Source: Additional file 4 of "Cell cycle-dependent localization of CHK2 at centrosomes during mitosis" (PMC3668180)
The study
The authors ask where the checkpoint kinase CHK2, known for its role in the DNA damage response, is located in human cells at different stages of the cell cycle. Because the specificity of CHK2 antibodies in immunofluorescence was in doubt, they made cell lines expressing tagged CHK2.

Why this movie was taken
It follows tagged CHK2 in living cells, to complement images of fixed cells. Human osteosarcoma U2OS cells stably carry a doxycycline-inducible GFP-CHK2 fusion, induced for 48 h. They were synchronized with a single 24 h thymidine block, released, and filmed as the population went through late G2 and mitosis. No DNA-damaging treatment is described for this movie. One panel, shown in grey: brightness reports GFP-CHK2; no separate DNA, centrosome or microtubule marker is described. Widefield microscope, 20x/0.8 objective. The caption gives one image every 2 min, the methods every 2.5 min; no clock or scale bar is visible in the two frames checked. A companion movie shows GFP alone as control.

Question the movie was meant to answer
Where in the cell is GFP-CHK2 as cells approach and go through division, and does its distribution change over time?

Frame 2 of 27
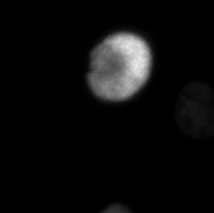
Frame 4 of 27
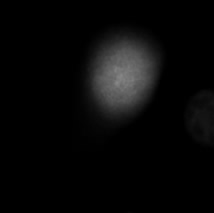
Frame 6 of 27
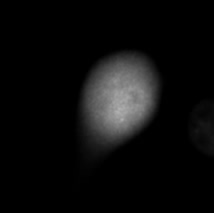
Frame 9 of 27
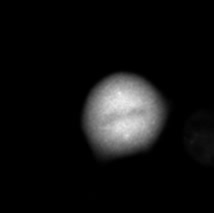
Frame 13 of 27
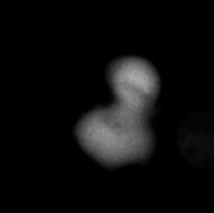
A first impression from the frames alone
A small GFP-CHK2 pool marks a probable pair of spindle poles, one seen before the other. Seen: one compact spot is visible before any plate (frames 5-6). An opposed pair is clear by frames 9-10, and the pair turns with the band between frames 9 and 11. The brighter member changes: the lower spot dominates at frames 6-8 and the upper at frame 10. Known: centrosomal CHK2 has been proposed, but partly from antibodies of doubtful specificity. Inference: a tagged protein that follows the spindle axis supports a minor pole pool. The uneven appearance could be focus, or unequal recruitment to older and younger centrosomes. GFP alone showed no comparable pair, but it may differ in focus or expression.

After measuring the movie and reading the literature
Tagged CHK2 marks both spindle poles, as reported
In the one dividing human cell filmed, a small share of the tagged checkpoint kinase CHK2 sits at two dots on either side of the aligned chromosomes; the source paper itself reports this, and the apparent head start of one dot cannot be told from image noise.

What cannot be tested comes first. The movie holds one GFP-CHK2 cell, no centrosome marker and no marker of centrosome age, and its GFP control is one cell of unknown relative expression. Cause and mechanism are therefore outside its reach.

The two dots are real in this cell. As it reaches metaphase the chromosomes appear as a dark band in diffuse GFP-CHK2, with a small bright focus 20-25 px to each side, near the midline. If pole-sized sectors are rotated around the band through 36 orientations, the pole axis gives the strongest opposed pair in 5 of 5 plate frames; in the GFP-alone cell it does so in 0 of 5. Frames are not independent, but the dots also turn with the band by about 30 degrees between frames 9 and 11, staying 42-44 px apart. Spindle poles are the natural reading.

Some measurements are less kind. The pair is the two brightest interior peaks in only 3 of 5 plate frames, individual spots can sink to about 3.6-4 SD, where unrelated peaks also occur, and pole-like geometry alone is met by 1.5-3% of random peak pairs in this cell and 1-3% in the control. I found no assignable pair in anaphase.

The claim that one pole appears before the other fails. A weaker second candidate exists in frames 4-6, near noise. The lower spot is nominally stronger in 5 of 7 frames, but never by more than 1.1 noise SD, and the reversal in frame 10 is 0.4 SD. Noise explains this; spindle tilt or focus may contribute, though edge sharpness showed no focus change.

The source paper already reports the main result: title, abstract, movie caption and Results place CHK2 at mitotic centrosomes. Figure 4 marks the spots in two live cells, in one of them a single spot before the plate and two beside it. The check the first reader asked for was largely done in fixed cells: spots coincide with gamma-tubulin, GFP and CHK1 fusions lack them, nocodazole leaves them, PLK1 loss removes them. Additional files 1, 6 and 7 do not address spot intensity.

The nearest lead for the asymmetry is PMC11252449, where PLK1 is about 7% enriched on old centrosomes in human metaphase cells. A bias that small could not be detected here. My limited searches found no test of CHK2 by centrosome age. Verdict: a real pair of pole foci, already the paper's headline; the asymmetry is unresolved and most likely noise.

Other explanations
1. Truly unequal recruitment to older and younger centrosomes (about 10%, as the cause of the uneven look). For: nominal lower excess in 5 of 7 frames; CHK2 at centrosomes needs PLK1, and PLK1 is 6.6 +/- 10.8% enriched on the old centrosome in human metaphase cells. Against: such a bias is far below the noise of a spot of about 4-5 SD; no age marker; not significant in 0 of 7 frames' favour.
2. Noise peaks or vesicles instead of poles (about 3%). For: single spots in single frames are near noise, and in 2 of 5 plate frames the pair is not the top two. Against: rotation test 5 of 5 and co-rotation with the plate.
3. Passive trapping of any GFP at poles (about 2%). For: one control cell, expression not matched, and slight centrosome staining in some interphase cells with very high GFP. Against: 0 of 5 control frames; fixed GFP and GFP-CHK1 negative in mitosis.
4. Saturation or display artefact (under 1%). Against: no saturation in these frames; the contrast measure is relative to local background.

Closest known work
PMC3668180 (opened; source): same finding and same movie, with gamma-tubulin colocalisation and PLK1 dependence. Left as new: nothing established; only the undiscussed inequality of the two spots, which is not significant here. PMC11252449 (opened at passages): PLK1, pericentrin and Cdk5Rap2 mildly enriched on old centrosomes in symmetrically dividing human cells; the passages read do not concern CHK2. PMC7433902 (opened at passages): Polo asymmetry on centrioles in fly neuroblasts; different organism and protein. PMC4069685 (opened at passages): CHK2 Thr68 phosphorylation by DNA-PKcs in mitosis; not a two-pole observation. PMC4579388 (not opened; abstract only): centrosome age biases kinetochore-microtubule stability in human cells.

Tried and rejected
A first plate segmentation (darkest pixels) gave false plates in frames 4-7 and angles of 76-86 degrees in frames 8-11; it was replaced by a line search. One script failed on an empty mask and was corrected. GFP frame 7 was not segmentable; GFP peaks above 4 SD in frames 11-12 lie at the border with a neighbouring cell, outside the pole sectors. Random pairs of local peaks with pole geometry: 1.5-3.0% in CHK2 and 1.1-2.7% in GFP, so geometry alone does not discriminate, only geometry plus brightness does; hence the rotation test. Anaphase frames 12-13: top peak 3.4 SD in frame 12; the 4.8 and 4.1 SD peaks of frame 13 lie in or near the upper daughter and the neck and could not be assigned to poles, so the paper's 'until anaphase' is not shown by this cell. The edge-sharpness measure was uninformative.

